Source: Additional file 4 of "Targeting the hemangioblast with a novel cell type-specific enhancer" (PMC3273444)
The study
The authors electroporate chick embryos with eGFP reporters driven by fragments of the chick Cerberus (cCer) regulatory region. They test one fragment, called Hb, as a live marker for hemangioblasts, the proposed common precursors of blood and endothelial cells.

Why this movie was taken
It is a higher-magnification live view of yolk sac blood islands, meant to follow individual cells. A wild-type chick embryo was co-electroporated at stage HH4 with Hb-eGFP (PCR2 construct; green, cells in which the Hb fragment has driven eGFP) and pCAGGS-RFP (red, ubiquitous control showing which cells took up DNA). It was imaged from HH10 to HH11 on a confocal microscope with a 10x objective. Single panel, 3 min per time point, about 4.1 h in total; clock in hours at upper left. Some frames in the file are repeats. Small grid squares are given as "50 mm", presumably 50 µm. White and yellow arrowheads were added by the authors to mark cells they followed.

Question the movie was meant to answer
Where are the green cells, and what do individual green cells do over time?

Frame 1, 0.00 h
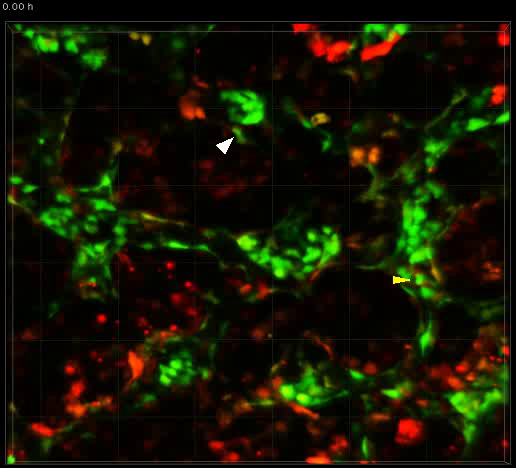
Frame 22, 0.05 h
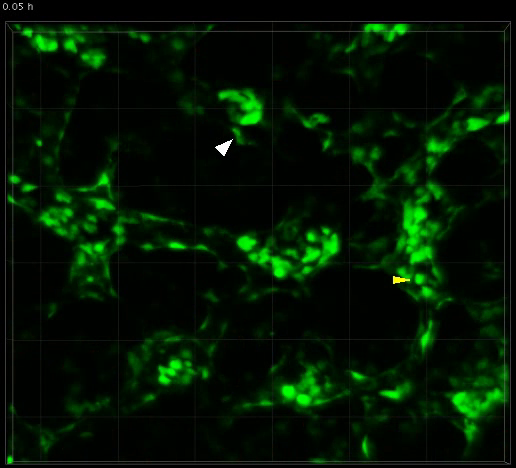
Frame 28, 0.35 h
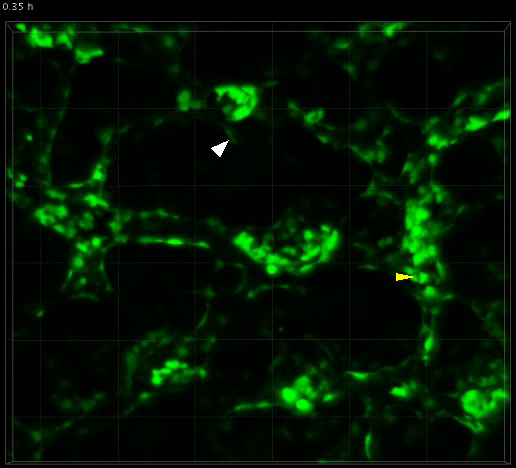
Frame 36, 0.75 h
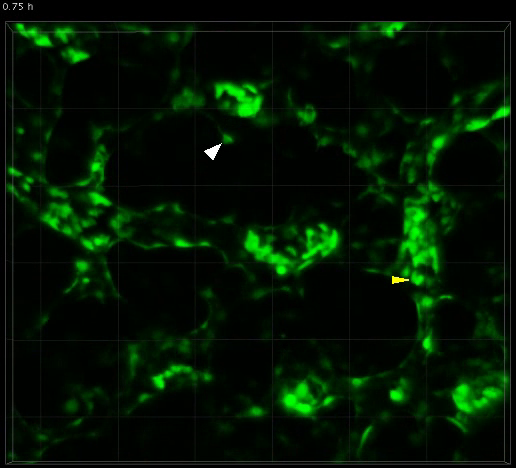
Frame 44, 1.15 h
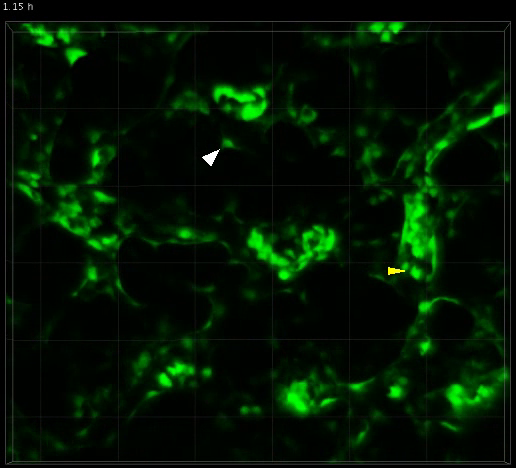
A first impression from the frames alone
One eGFP/RFP double-positive cell forms and keeps a closed ring around an unlabelled core for about 4 h. At 0.00 h a small double-positive body with a dark centre lies beside the upper cluster. It opens into a clear ring by about 1.0-2.5 h, roughly 15 µm across. At first it joins a strand by a tail, but from about 3.0 h it looks free, and from about 3.3 h it becomes an elongated loop with two thick sides. It is double-positive at both ends of the movie, which favours the same cell or clone throughout. A stable ring that small could be an endothelial cell wrapping an unlabelled blood cell, a cell with a large vacuole that becomes an intracellular lumen, or endothelium around a thin tissue pillar. The notes mention it only briefly. A bright cell with an unlabelled nucleus is a duller option, but the growth of the hole makes that less likely.

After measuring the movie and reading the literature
A tiny hollow capsule forms between blood islands
In one chick embryo, a small object carrying both fluorescent labels opened over about two hours into a thin-walled ring with two thick bodies on its wall, which may be a tiny two-cell capsule rather than one ring-shaped cell, although cell number and contents were not tested.

In the early chick yolk sac, blood cells cluster in islands while flat endothelial cells link them into vessels. The first reader saw a small ring near the upper island and proposed that one cell forms and keeps a closed ring for about four hours.

The decisive tests are missing: no nuclear or membrane label, no depth information, no dye, and red is shown only at the two ends. Cell number, core contents and mechanism are therefore untested.

What is seen is one object, followed at 83 distinct time points. It starts as a compact double-labelled body with a small hole. In red, which largely excludes its green neighbour, it grows from 19.8 x 12.2 to 28.0 x 21.4 pixels while summed red does not rise. Both axes lengthen, so simple tilting of a rigid ring is unlikely, though this rests on two time points and one relative threshold. Colour matches at start and end, 1.05 and 1.02, and is even round the late ring.

Closure is weaker than claimed. The weakest rim point exceeds the centre by 15% in 61 of 83 time points, including all 22 at 1.9-2.95 h, but is no brighter than the centre in six. The core also brightens again after an image jump at frames 80-81.

'One cell' is doubtful. Two thick bodies appear in 44 of 45 time points after 1.9 h. From the geometric centre they are at least 140 degrees apart in 12 of 16 late frames; in frames 88-92 they lie near the long axis, which a tilted shell could also produce. No division was resolved.

I favour a two-cell capsule around fluid (45%), inferred from shape and shared colour. A single vacuolated cell (27%) fits the signet-like start and resembles smaller cells in Fig. 2J. Endothelium round an unlabelled cell or pillar (18%) remains possible. Endothelial identity itself is assumed, because the reporter also marks blood cells.

It did not recur in two other movies; one cannot resolve it, and the other is short and later. The paper's text, both figures and all supplements do not describe it. Lumens opening within or between endothelial cells are well known; the nearest paper opened models both routes. What is left is one unreplicated live example in chick yolk sac, of modest interest.

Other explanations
1. Single cell with a giant vacuole (intracellular lumen, yolk or lipid droplet, stressed cell), about 27%. For: signet-like start; small dark-cored green cells of ~7 um in Fig. 2J; early single peak. Against: two late thick bodies; late size ~18 x 14 um.
2. Endothelium round an unlabelled cell or tissue pillar, about 18%. For: crescents edge larger avascular holes here; a core of ~8-10 um could hold a cell; unlabelled cells are common. Against: the hole grows from very small; the object ends apart from the strand. No distinct red core at the end, but that is weak evidence.
3. A preformed ring or shell that tilts, or focus and overlap effects, about 8%. For: image jump and core rise at frames 80-81; peaks near the long axis at frames 88-92. Against: both red axes grow, whereas rigid tilt should not lengthen both; it moves as a unit with uniform final colour.
4. Nucleus excluding reporter, about 2%. Untagged fluorescent proteins normally enter nuclei (established knowledge); Fig. 2H cells are filled.

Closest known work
NEAREST OPENED: PMC3899873 (passages), a model and review of lumen opening by vacuoles within cells or separation between cells, citing live zebrafish work. Same: a space opening in or between few endothelial cells. Differs: simulated tubes, not an isolated capsule. Left as new: one live example in chick yolk sac that ends apart in projection.
PMC2939056 (passages): live quail vasculogenesis with a nuclear reporter; no such ring in passages seen.
PMC3667859 (passages): quail endothelial cells round up and detach into flow; no hollow capsule in passages seen.
PMC2080762 (opened by search words): no match for lumen, vacuole, vesicle or cavity; its abstract says division plays no major role in chick ventral mesoderm, a caution for the two-sister reading.
PMC3247189 (commentary, passages) and PMC3683161 (passages): not described in passages seen.
PMC7307772, PMC3839925: abstracts only, endothelial vacuoles or vesicles in lumen formation.
Sabin's chick work on angioblast liquefaction is recalled, not opened.

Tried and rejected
Flood-basin segmentation: unstable, no basin in 16 frames; no hole-area curve claimed. First whole-field scan missed the known ring in its longest tracks; discarded. Second detector recovered it in 33 frames (53-87 only); of the tracks inspected, four others in the main movie and ten in S5 were gaps between packed cells. As it misses the ring before 53 and after 87, absence elsewhere is weak to moderate evidence. Summed eGFP before frame 88 includes neighbours. The first report's 'confirmed', 'opposite walls in nearly all frames' and 'every sector' were narrowed after a check. Searches 21, 22, 29-31 and 34 gave nothing closer.

